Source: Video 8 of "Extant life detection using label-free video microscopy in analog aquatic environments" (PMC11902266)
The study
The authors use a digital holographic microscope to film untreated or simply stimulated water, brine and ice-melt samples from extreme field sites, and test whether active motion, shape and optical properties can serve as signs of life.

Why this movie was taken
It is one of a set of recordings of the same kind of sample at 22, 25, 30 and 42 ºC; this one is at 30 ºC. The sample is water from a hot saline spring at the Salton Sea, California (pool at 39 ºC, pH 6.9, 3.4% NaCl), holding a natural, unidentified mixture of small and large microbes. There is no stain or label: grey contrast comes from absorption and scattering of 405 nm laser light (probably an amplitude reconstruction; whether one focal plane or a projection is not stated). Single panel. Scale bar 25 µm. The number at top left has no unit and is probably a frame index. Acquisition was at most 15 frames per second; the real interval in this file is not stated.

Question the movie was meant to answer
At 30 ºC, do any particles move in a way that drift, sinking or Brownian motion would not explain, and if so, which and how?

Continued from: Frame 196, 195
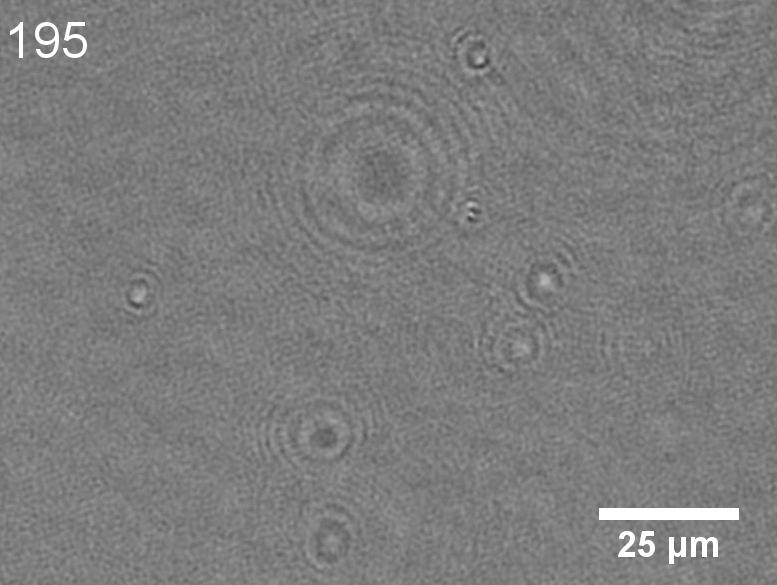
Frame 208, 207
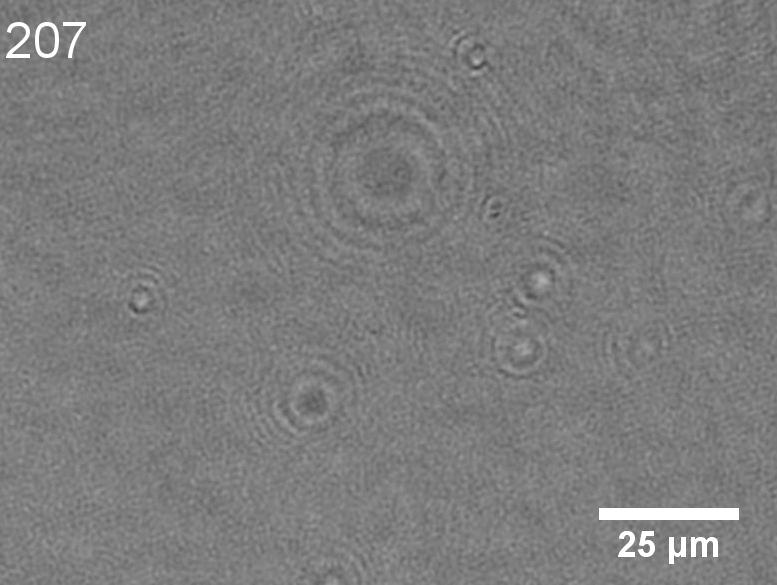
One of the two parted swimmers, the dark-centred fourth mover, now reorients sharply, a change of course that neither sinking nor a steady current would produce. It runs about 6 µm by count 201 (at most about 23 µm/s), nearly halts until 203, then sets off about 3 µm along a heading turned by roughly 100°. Many bacteria run, stop or tumble, then run again when their flagellar motors switch or pause, and this resembles that pattern. One turn cannot identify the mechanism, though; rotation by Brownian motion during the halt, or a tilt in depth, might contribute.

The other swimmer, the bright-centred small entrant, covers about 6 µm by count 204 toward the field's edge (at most about 15 µm/s), where it is partly cut off by 207. The compact cell candidate also advances steadily, about 4 µm (at most about 8 µm/s), its double core fading at the end, probably through a small change of depth. Most neighbours shift about 1–2 µm or less.

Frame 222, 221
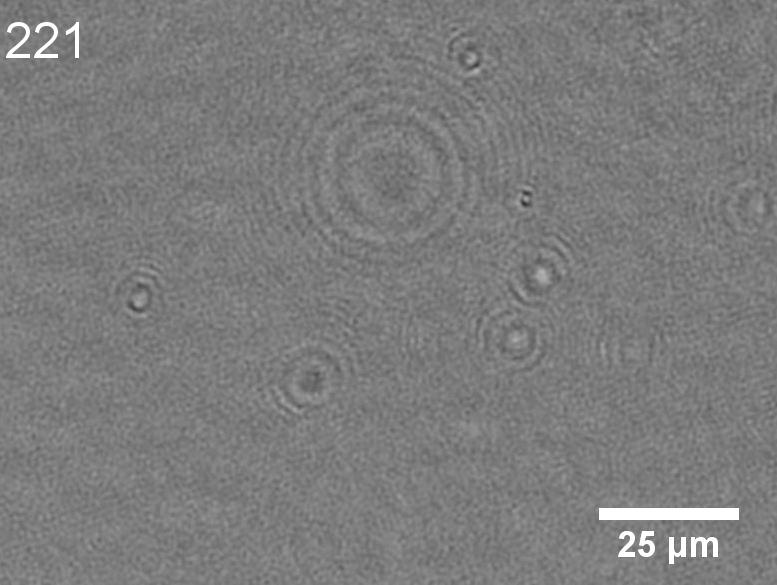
The compact cell candidate keeps propelling itself, covering about 6 µm (at most about 9 µm/s) on a gently bending path, slower around counts 212 to 216 but with no full stop. The ringed neighbours close to it shift only about 1–2 µm, so a current cannot account for this.

Its paired dark core still lies roughly across the direction of travel, in the same direction as when the path ran along it. A body axis should turn with the swimmer, so diffraction close to focus is the likelier source of the pair, though a wide or curved cell or two joined cells is not excluded.

The other remaining mover, the dark-centred fourth, advances about 4 µm in two short steps, around counts 207–211 and 213–217, with a small retreat between and little progress after. Intermittent thrust would fit, but each step is only about 2–3 µm, so Brownian motion may contribute. The small entrant leaves the field by about count 212, still on its outward course.

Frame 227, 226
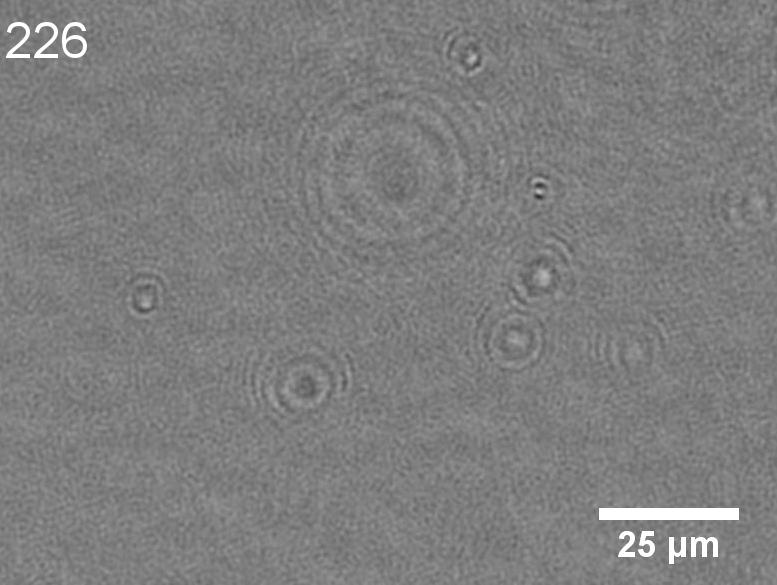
The compact cell candidate is the only particle clearly propelling itself over these few counts. It travels about 3 µm along its established course, gently at first and fastest in the last step, where it gains roughly 1 µm in a single count. Its average is at most about 10 µm/s, somewhat quicker than in the previous stretch. The two ringed neighbours beside it barely shift, so local flow cannot account for it. A motor increasing its thrust, or a path turning into the image plane, would fit, but one larger step could also include Brownian displacement.

Its paired core closes into a dark ring around a bright middle at count 224 and is double again by 225, still across the path. So quick a return fits a wobble or a small shift near focus, not two cells separating.

No other particle moves more than about 2 µm. The ringed fourth mover therefore gives no evidence of swimming here, though so short an interval cannot show that its motor has stopped.

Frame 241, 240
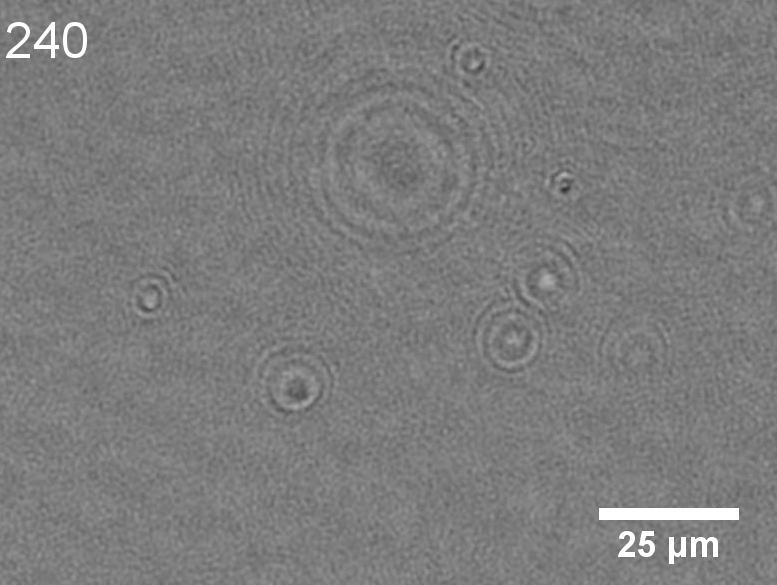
The compact cell candidate remains the only clear swimmer, but its last quick step did not lead into a faster run. It barely advances until count 228, then covers about 4 µm by 240 at a fairly even pace (at most about 8 µm/s). That weakens my suggestion of rising motor thrust; a chance Brownian step is now likelier. Its path runs diagonally until about 233, then bends slightly, as expected of a small cell whose heading Brownian rotation or its own motors gradually alter.

Its core alternates between an upright pair, a slanted pair and a closed ring with a bright middle. Repeated changes during steady travel fit a body wobbling or shifting slightly near focus better than division.

The fourth mover, still dark-centred and ringed, wanders about 2.5 µm one way by 235, then partly returns, ending about 2 µm from its start. That lies within reach of Brownian jostling, so it shows no clear swimming here. No other particle makes sustained progress, so only a small share of this community is visibly propelling itself here; stillness does not show that the rest are dead.

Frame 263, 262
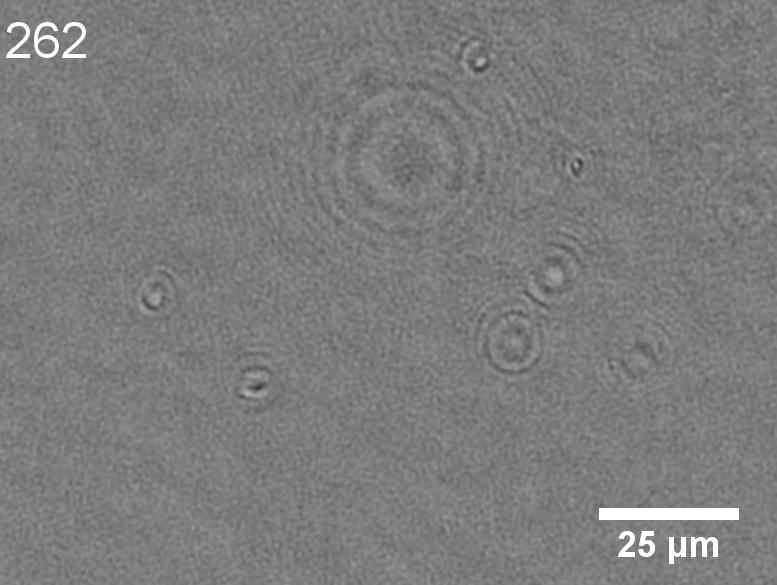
The fourth mover now rejoins the compact cell candidate in self-propelled travel, showing that a particle with no sustained progress in the last stretch can soon set off. This same swimmer, which earlier passed the entrant and then turned sharply, travels about 7 µm (on average at most about 7 µm/s) in bursts. It makes little headway until count 251, then takes two steps of roughly 3 µm, at 251–255 and 258–262, with a near-stop between. Its rings shrink to a small barred form while two other ringed neighbours keep theirs, so it is probably moving toward the focal plane. Intermittent thrust, or swimming that dips in and out of the image plane, would fit both changes.

The compact candidate goes only about 4 µm (at most about 4 µm/s), hardly moving until about 253, and then heads off in a different direction. Its core again varies between paired and single, as before. Most neighbours shift about 1 µm, so Brownian motion or a shared current alone is unlikely to carry the ringed particle so far.

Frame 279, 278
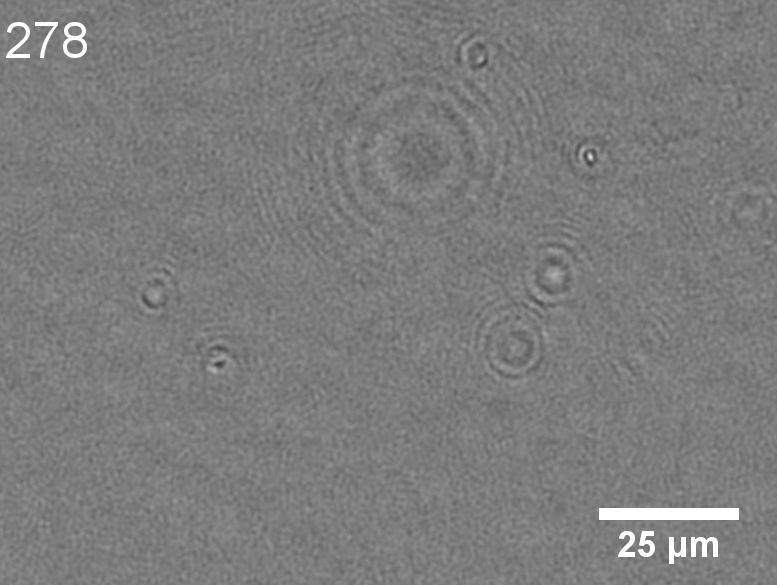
The fourth mover, which set off in the last stretch, keeps propelling itself and is now the only clear swimmer. It covers about 8 µm (on average at most about 11 µm/s), now at a fairly even pace of 0.5–0.6 µm per count rather than in bursts. It runs along one heading until about count 275, then veers, which fits a cell reorienting, though Brownian rotation could turn something this small.

Its body shows a dense, dark core in narrow rings, which supports my suggestion that it was approaching the focal plane. The core is strong at 270, faint at 272–273, strong at 275 and smaller by 278; that quick alternation fits body roll or wobble on top of the slower change of depth.

The compact cell candidate creeps only 2–3 µm, too little to show swimming in this stretch alone. Its paired and ring forms keep recurring, so they are no evidence of division. Most neighbours shift under 1 µm, arguing against a shared current. One faint neighbour loses contrast without clear travel, probably through tilt or depth.

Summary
In a natural mixture of spring microbes, a few members travelled independently while others mostly jittered. Propelling a body this small takes continuous work, probably by flagella, which are unresolved here. Chemical or ionic energy would drive them, but neither motor nor fuel is visible.

The compact cell candidate travelled until about count 42, paused at 48–59, set off again, stalled at 110–122, then restarted. Between 79 and 130 it moved only about 4 µm net. Afterward it took a clearly different heading and covered about 35 µm net by 278. Its rings widened to about count 45, closed by 85, then inverted to a bright centre by 104, so it probably swam in depth as well, through the focal plane. A small entrant appeared by 45 and left by about 212. A strongly defocused mover entered by 47 and crossed at roughly 1.2–1.5 µm per count until about 130. A fourth, ringed mover approached the entrant at 147–167; they passed at 174–179 and parted. The entrant stayed bright-centred and the fourth dark-centred, so their identities hold. The fourth turned sharply at 201–207, then travelled again at 251–278.

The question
Yes for movement, with strong support. Particles stop, restart, turn and cross in opposing directions (48–79, 122–147, 147–207, 251–278), so Brownian motion, uniform sinking or one shared current cannot explain them all. Four small neighbours spread as diffusion predicts, their mean squared displacement growing roughly in proportion to time, whereas the compact candidate, entrant and fourth mover spread far faster. Those three are likely swimmers. The defocused mover is probably a fourth: a large ringed particle at a probably similar depth crept only about 28 µm in the whole movie, perhaps by slow drift.

Nearly a third of counts repeat the previous image, so speeds are upper limits that assume 15 distinct images per second. Species, propulsion mechanism, exact speeds and any temperature effect remain unanswered; one field at 30 ºC cannot show what warming did.

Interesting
1. The compact candidate's in-plane pauses coincide with its widest rings, around 41–48 and 110–122. It may have been turning in depth rather than idling its motor. I am confident of the pauses, moderately of the depth reading. Refocusing the original holograms to track it in three dimensions, with flagellar staining, would separate these.

2. Its core alternates between a dark pair and a ring with a bright middle, and the pair keeps nearly one direction whether the path runs along it (130–147) or across it (176–226). A long body should turn with its path, so optics near focus are the likelier cause, with wobble adding the quick changes; a wide cell or two joined cells remain possible. Confidence is moderate. Imaging a small bead through focus on the same instrument, then cells with membrane and DNA stains, would test it.

3. The entrant and fourth mover veer as they pass at 174–181, within about 7 µm in the image plane. Their opposite contrast suggests different depths, so coincidence seems at least as likely as deflection by each other's flow. Confidence is low. Depth-resolved tracking of many encounters, compared with turn rates of isolated swimmers, would show whether proximity matters.

